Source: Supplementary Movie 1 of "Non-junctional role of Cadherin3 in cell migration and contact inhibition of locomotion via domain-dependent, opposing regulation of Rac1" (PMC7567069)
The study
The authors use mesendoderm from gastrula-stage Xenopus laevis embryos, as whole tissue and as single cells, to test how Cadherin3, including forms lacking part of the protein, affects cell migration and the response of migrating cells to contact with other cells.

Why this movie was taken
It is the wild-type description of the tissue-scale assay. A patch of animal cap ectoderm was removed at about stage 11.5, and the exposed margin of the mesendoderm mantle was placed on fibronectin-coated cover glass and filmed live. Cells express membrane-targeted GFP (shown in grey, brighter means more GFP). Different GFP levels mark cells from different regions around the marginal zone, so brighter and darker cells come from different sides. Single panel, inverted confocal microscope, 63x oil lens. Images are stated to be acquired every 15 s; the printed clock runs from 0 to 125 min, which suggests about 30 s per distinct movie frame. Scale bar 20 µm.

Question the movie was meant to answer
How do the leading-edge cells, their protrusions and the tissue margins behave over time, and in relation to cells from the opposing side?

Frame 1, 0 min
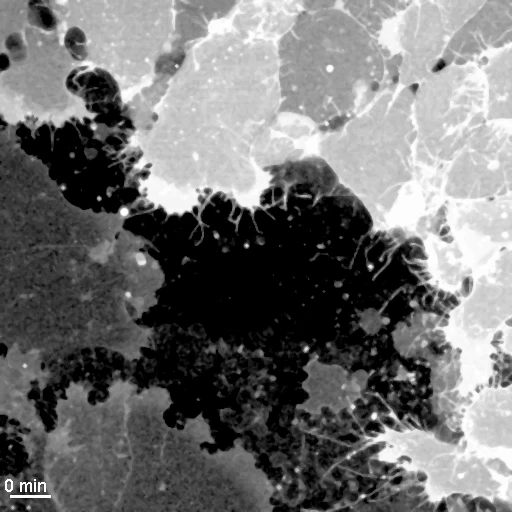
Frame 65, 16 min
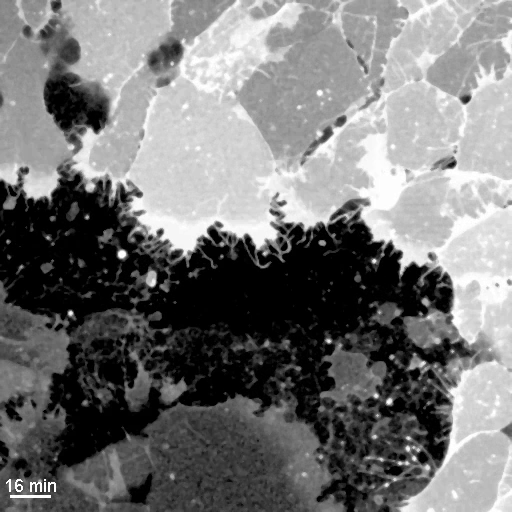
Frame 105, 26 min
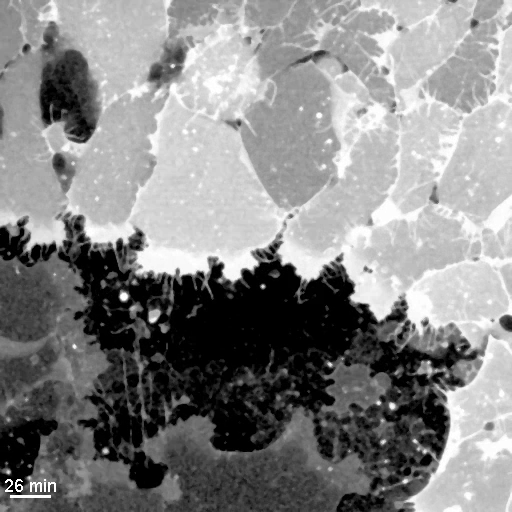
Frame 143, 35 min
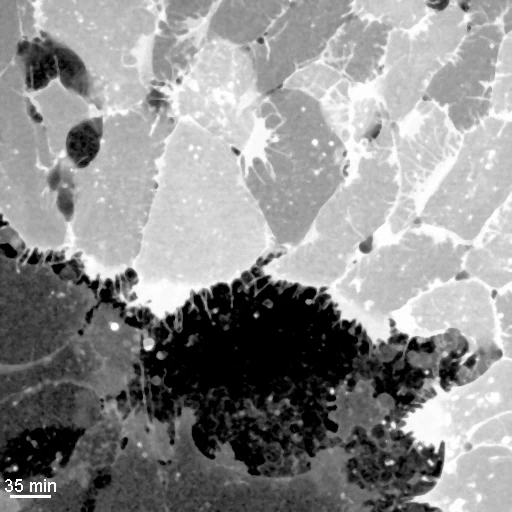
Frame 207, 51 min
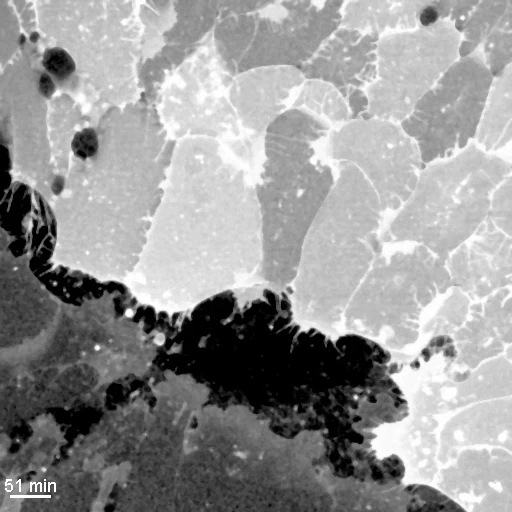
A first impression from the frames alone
Debris ahead of the high-GFP margin travels forward for about 30 min, then nearly stops once the low-GFP front closes in. Seen: a persistent bright particle moves tens of micrometres in the direction of high-GFP advance, staying ahead of the margin, between 0 and about 32 min. From about 32 to 71 min it hardly moves. The isolated membrane patch at the other end shifts far less, so uniform stage drift does not explain it. Known: crawling cells usually pull substrate back toward themselves, so forward motion ahead of a front is the opposite of simple traction. Inference: the opposing low-GFP cells may pull a loose matrix toward themselves, or unseen thin protrusions may carry the particle. The mantles would then be mechanically coupled before touching.

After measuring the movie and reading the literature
Gap debris moves together as a stretchable layer
In one movie, debris in the gap between two approaching frog-embryo tissue edges is not fixed to the glass but shifts together, like a stretchable sheet, by up to about 50 micrometres; what moves it is untested.

What cannot be tested comes first. There is one usable movie, no label for matrix, and no perturbation, so the cause of the motion and any effect on cell behaviour are open.

What is seen is clear. The bright particle moves about 50 µm in 32 min, and both other particles tracked move the same way. It is one marker of a larger motion: 228-360 gap windows per interval moved coherently in 5 of 6 intervals sampled, with more scatter in the sixth. Distances between landmarks change, some shrinking and one growing, so the material deforms. Top cells stay nearly still when the gap moves fastest, and no whole-field jump occurs. Stage drift therefore cannot explain it. A loosely held layer on the coated glass is the simplest reading; calling it fibronectin is inference, and dim cell processes remain possible.

The reader's time course needs correcting. The particle continued to about 37 min and then moved back about 8 µm. It lay at the edge of a low-GFP cell while already moving, and slowed when covered again. That is one coincidence, not evidence that the low-GFP front stops it.

A pull by low-GFP cells is only partly supported. The direction and the retraction fibres favour it. On the left, however, the layer moves fastest near the high-GFP margin and is compressed towards the low-GFP front, which suits shortening fibres or forward carriage as well or better.

I also tested whether slips of the layer precede cell collapse. In one episode they do: gap motion begins at frames 44-45 and peaks near 50, and the left low-GFP cell collapses from about 51-53; a second peak at 59 precedes its neighbour's collapse at 62. Over 200 frames, however, only 2 of 7 retraction events closely follow a speed peak and 10 of 12 peaks have no such retraction. The lag correlation of 0.56 drops to 0.18, with its sign reversed, once this episode is left out. No general link is claimed.

Figure 1D of the source paper appears to show the first collapse and reads it as contact inhibition; Figures 1-3, the text read and the supplement text do not mention moving debris or substrate. Interaction through deformable substrates is known elsewhere, closest in keratocyte pairs on gelatin. What remains new is the observation itself, in one embryo.

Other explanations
1. Stage drift or rotation as sole cause: <3%; contradicted by landmark strain and still cells.
2. Floating debris or flow: about 5%; the texture keeps its pattern and moves in sharp steps.
3. P1 dragged by a visible high-GFP filopodium: <10% as main cause; P1 touches one early, but 2 of 2 other particles and the texture also move.
4. The high-GFP margin, or settling of the embryo, pushes or carries the layer: 30%. For: compression in the left column. Against bulk settling alone: top cells moved 2.4 px while the gap median was 13.1 px over frames 102-122.
5. The layer is thin dim cell processes or membrane, not matrix: 20-25%; no matrix label exists.
6. Slip before collapse: unseen adhesion loss (contact inhibition), the sheet pulled from under the cells, or coincidence. Not separable. The second slip is not independent, since L1 was still withdrawing during it.
Rivals overlap, so figures need not sum to 100%.

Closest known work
Nearest, opened: PMC6396918. Keratocyte pairs on soft gelatin turn before touching, explained by substrate-mediated elastic interaction. Same: cells can affect each other through a deformable substrate. Differs: engineered gel, single cells, measured traction.
PMC6478854 (opened): contracting fibroblasts deform collagen and attract macrophages hundreds of µm away. Differs: thick gel, different cells.
PMC5988567 (opened): Xenopus neural crest contact inhibition with adhesion loss and measured substrate displacement. Differs: cell pairs, contact-dependent.
PMC11360141 (opened passages): Xenopus mesendoderm closure model; leading-row traction on fibronectin. The passages read do not describe a moving layer.
PMC3365023 (opened): avian fibronectin texture; not a direct match.
PMC8077938: search entry only.
What is left as new: a direct view, in 1 movie, of gap material moving and deforming during Xenopus mesendoderm closure on coated glass. Coupling itself is not shown.

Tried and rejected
Went against the reading: the slip-collapse link fails outside frames 41-66, and 10 of 12 speed peaks lack a closely following loss (an earlier partial count is); compression rather than stretch on the left; slip peaks before L1's front retracts, against simple recoil. Affine fits left 2-5 px residuals, so regional medians were used. Margin-versus-sheet advance was dropped: the margin detector failed at several columns and the parcel tracker gave 31 px where P1 moved about 60 px. ΔE blob tracks were noisy and patch matching inconclusive.

